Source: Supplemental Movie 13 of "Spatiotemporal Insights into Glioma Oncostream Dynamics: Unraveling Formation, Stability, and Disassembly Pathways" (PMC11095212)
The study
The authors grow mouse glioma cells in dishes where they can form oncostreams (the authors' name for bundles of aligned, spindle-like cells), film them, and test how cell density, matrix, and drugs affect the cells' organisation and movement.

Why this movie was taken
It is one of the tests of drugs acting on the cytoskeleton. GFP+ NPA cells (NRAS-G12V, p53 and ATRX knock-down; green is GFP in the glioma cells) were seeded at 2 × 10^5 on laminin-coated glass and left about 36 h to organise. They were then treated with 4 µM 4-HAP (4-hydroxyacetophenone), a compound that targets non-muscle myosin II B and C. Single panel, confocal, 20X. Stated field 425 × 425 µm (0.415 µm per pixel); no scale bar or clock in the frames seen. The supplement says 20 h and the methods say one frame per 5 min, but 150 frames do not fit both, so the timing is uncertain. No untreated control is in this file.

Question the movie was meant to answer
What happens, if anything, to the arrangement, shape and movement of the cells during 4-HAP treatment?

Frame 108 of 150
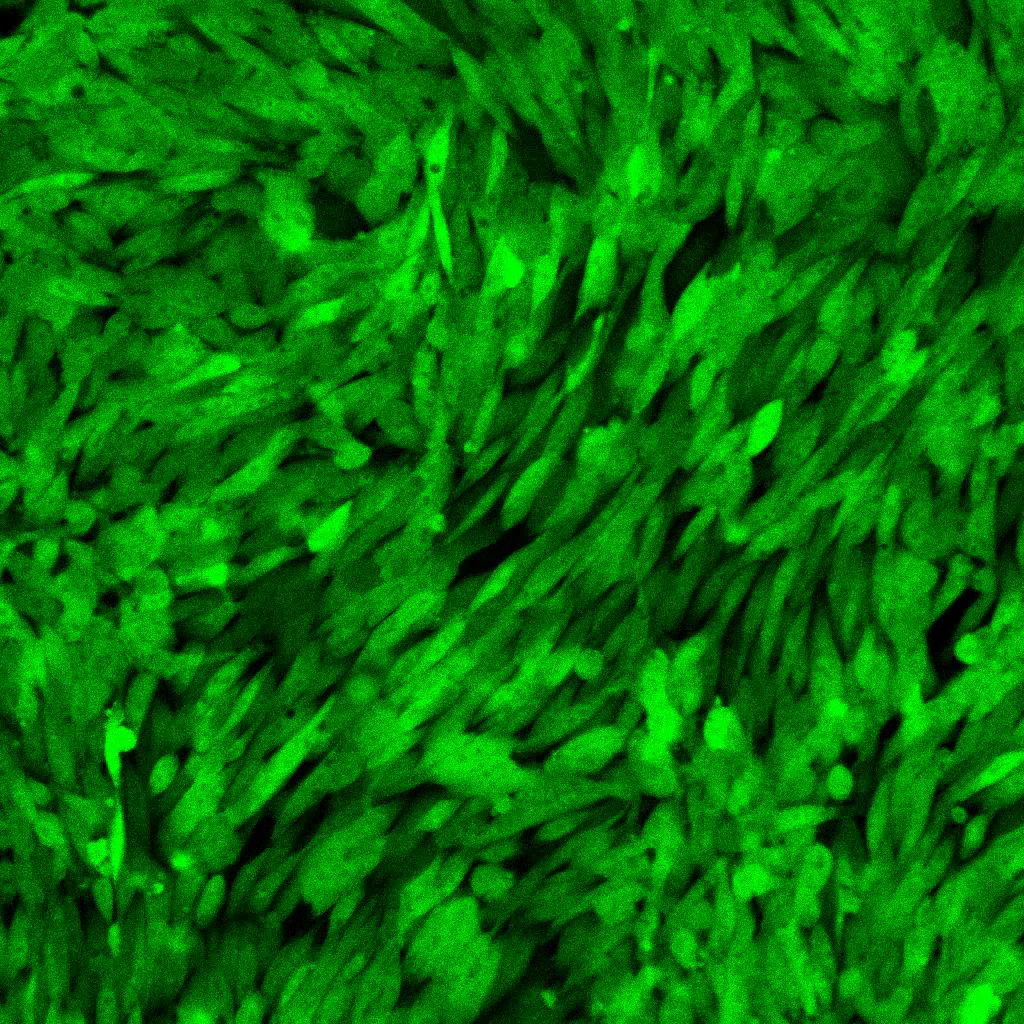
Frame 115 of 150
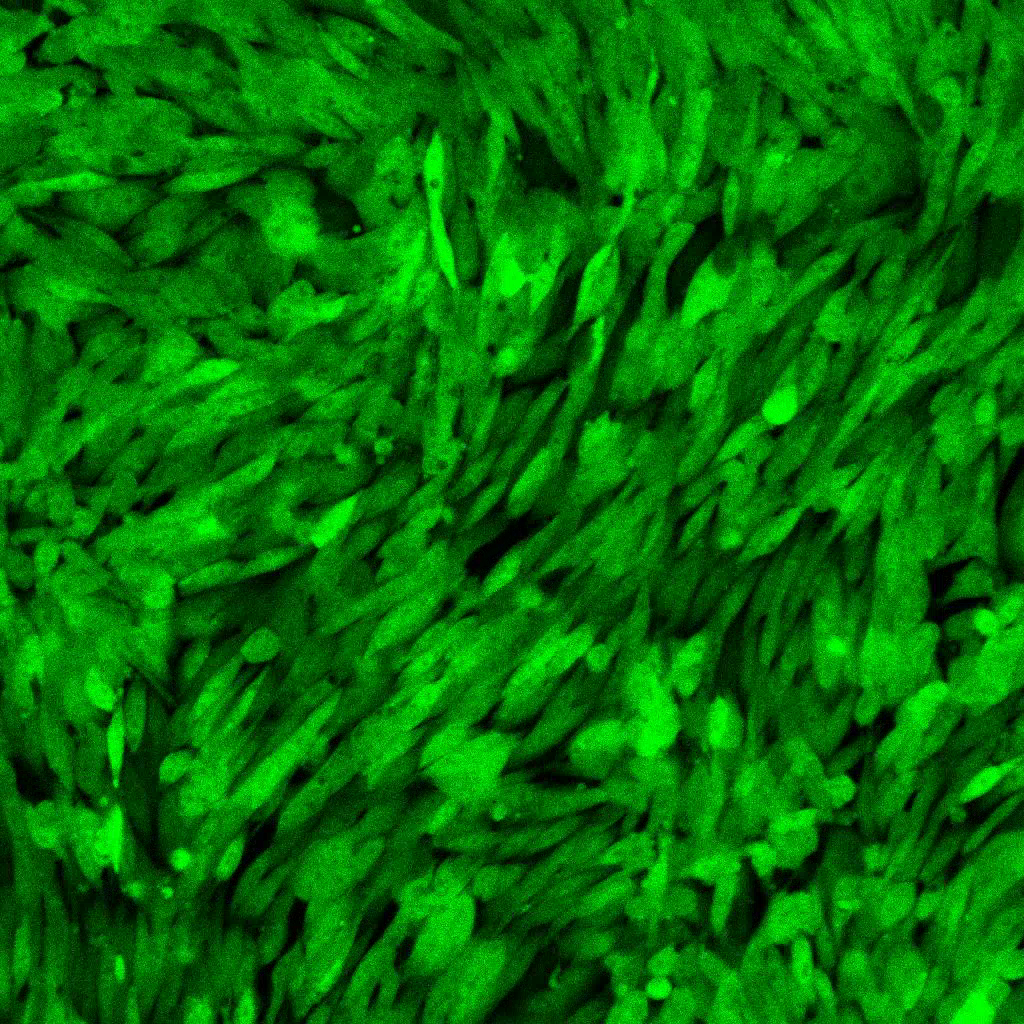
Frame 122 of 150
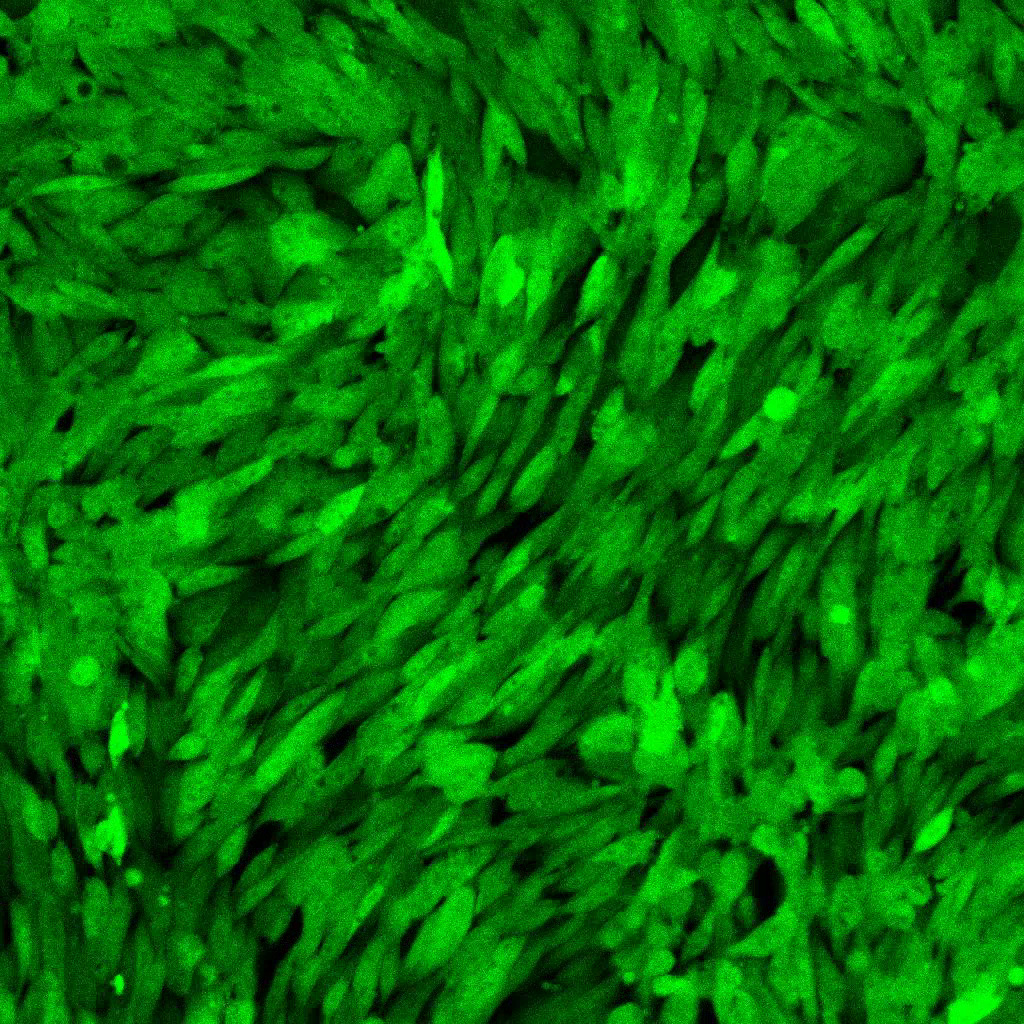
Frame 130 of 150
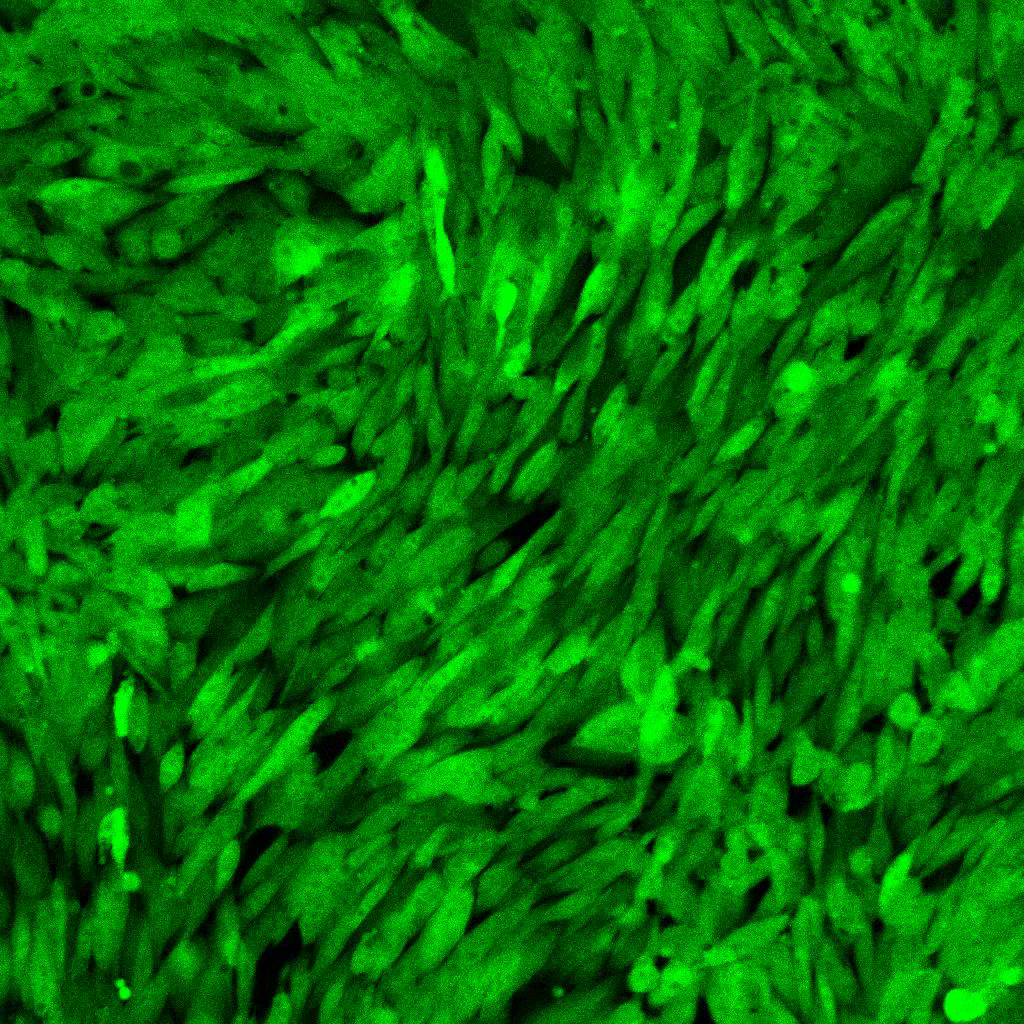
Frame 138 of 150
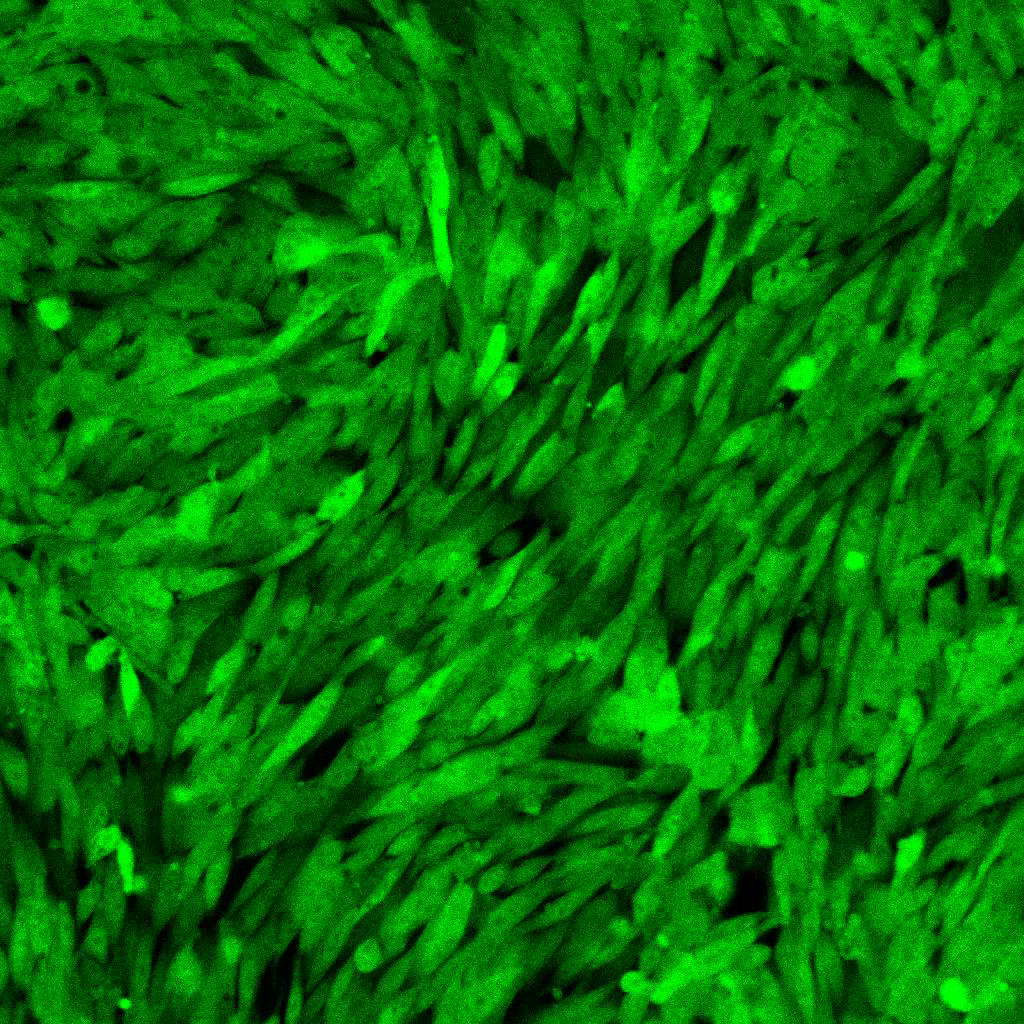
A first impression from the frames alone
A small bright round body moves persistently up the stream, apparently inside or on an elongated cell that moves with it. Seen: a compact, very bright round body can be followed through nearly every sampled frame from about 107 to 150. Its path is nearly straight, roughly 80-100 µm by eye, and it seems to speed up after about frame 138. That is far longer than the 'about a cell length' in my note for frames 138-146, and longer than the 47 µm burst I highlighted. In frames 115-132 the body sits near the middle of a broader, dimmer elongated cell that appears to advance with it. Established: live cells can engulf dying or living neighbours (efferocytosis, entosis), and spindle-shaped cells can migrate while carrying cargo. Inference: a glioma cell may have engulfed a bright cell fragment and kept migrating, so the body would act as a tag for directed migration under 4-HAP. A loose fragment carried by neighbours, or a small migrating round cell, would look similar.

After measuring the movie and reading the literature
One tumour cell carries a bright round body
In one film of a dense sheet of mouse brain-tumour cells, one moving cell carried a bright round body about 7.5 µm wide for roughly 100 µm; the film cannot show whether the body was inside that cell or stuck to its surface.

Engulfment cannot be tested here: the movie is one plane and one colour, and the z-stack with a membrane dye that would decide it does not exist in the file. What follows is one event, one body on one host.

The sheet of GFP-filled mouse glioma cells was filmed in 4-HAP. The first reader saw a bright round body travel up the stream with an elongated cell. That is correct. I found the body in 55 of 55 frames from 96 to 150, and an independent detector joined the same track. From frame 107 it goes 109 µm net along a 118 µm path. It is fast, slow (118-138) and fast again, so the late speed-up is a return to its first speed. Frame-to-frame drift is negligible.

One cell appears to carry it. Local flow just ahead of the masked body sums to 87 µm over frames 111-150, against 93 µm for the body, while the flanks move 31 µm the other way and 17 µm the same way. A block behind the body gave only 46 µm; it made obvious wrong jumps, but it does not help the claim. By eye one outline surrounds the body in 108-140. Before about 109 the host is ambiguous within a clump.

Inside or attached is close to even. The body is central and ringed by host-level signal for about 30 frames. Yet no vacuole is seen, though saturation makes this weak; no uptake is seen; and the body slips relative to the host and ends at a bulging edge by 143-150.

Nothing ties this to the drug. In this movie 19 of 20 bright-body tracks moved 27 µm or less. No carry over 40 µm appears among 3 tracks in Movie 8 or 45 in Movie 14, but these are few and sampled differently. Untreated Movie 14 has stationary bodies of similar look.

Figure S4A panels match the movie by eye at about 5 minutes per frame, giving about 30 µm/h. The paper's mean is 11 µm/h, so this host lies in the fast tail, with the reservation that the paper smoothed its tracks.

The passages I read do not mention carried bodies. Figure S4A shows the dot at 16 h without comment, and S4C-D plot long tracks nearby. Astrocytes are known to engulf and hold whole dead cells, but those did not migrate. What is left as new is a moving carrier, seen once, with enclosure unproven.

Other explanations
Host's own inclusion, GFP aggregate or nucleus, about 8%: nucleus unlikely because mottled, nucleus-like texture lies ahead of the body (inferred). Independent small round cell crawling on the host, about 5%: the slip at 138-147 fits, the matched path over 40 frames does not. Debris passed from host to host, about 3%: not seen in 111-150, open before 109. Different bodies joined, or drift, about 2%: every-frame track, two methods, negligible frame shift. Separate question, 4-HAP effect: not supported; one event, 0 of 2 controls scored is too few, and similar stationary bodies occur untreated.

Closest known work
Nearest opened: PMC3312890 (passages). Mouse astrocytes gather and engulf whole dead cells in culture, proven in vacuoles by confocal and TEM, and hold them for days; time-lapse alone could not tell inside from outside. Same: a cell of glial type holding a round corpse for hours, with the same ambiguity. Differs: those astrocytes did not migrate; here the host travels about 100 µm with the body, enclosure unproven. PMC9102690 (opened at search words): entosis review, entry driven by actomyosin contractility; no passage matched glioma. Not opened: PMC10907354 (listing says large entotic vacuole and crescent host nucleus, neither seen here) and PMC6796833 (title on engulfment by non-professional phagocytes). Seven searches of titles and abstracts showed no migrating glioma cell with an engulfed sibling; that is not proof of absence.

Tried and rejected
First back-tracker jumped to another spot at 107-108; replaced by a velocity-predicted track. A bright spot at frames 62-82 on a bright cell was tried as the origin: it fades by about 84 and is not linked to the body at 96, so the origin is unknown. Vacuole halo sought and not found, weak evidence. Block behind the body disagreed with co-motion; I judge it unreliable because of jumps such as +23 and -14 px, but it does not support the claim. Comparison with the paper's mean speed is loose, since its tracks were smoothed and my timing is by eye.

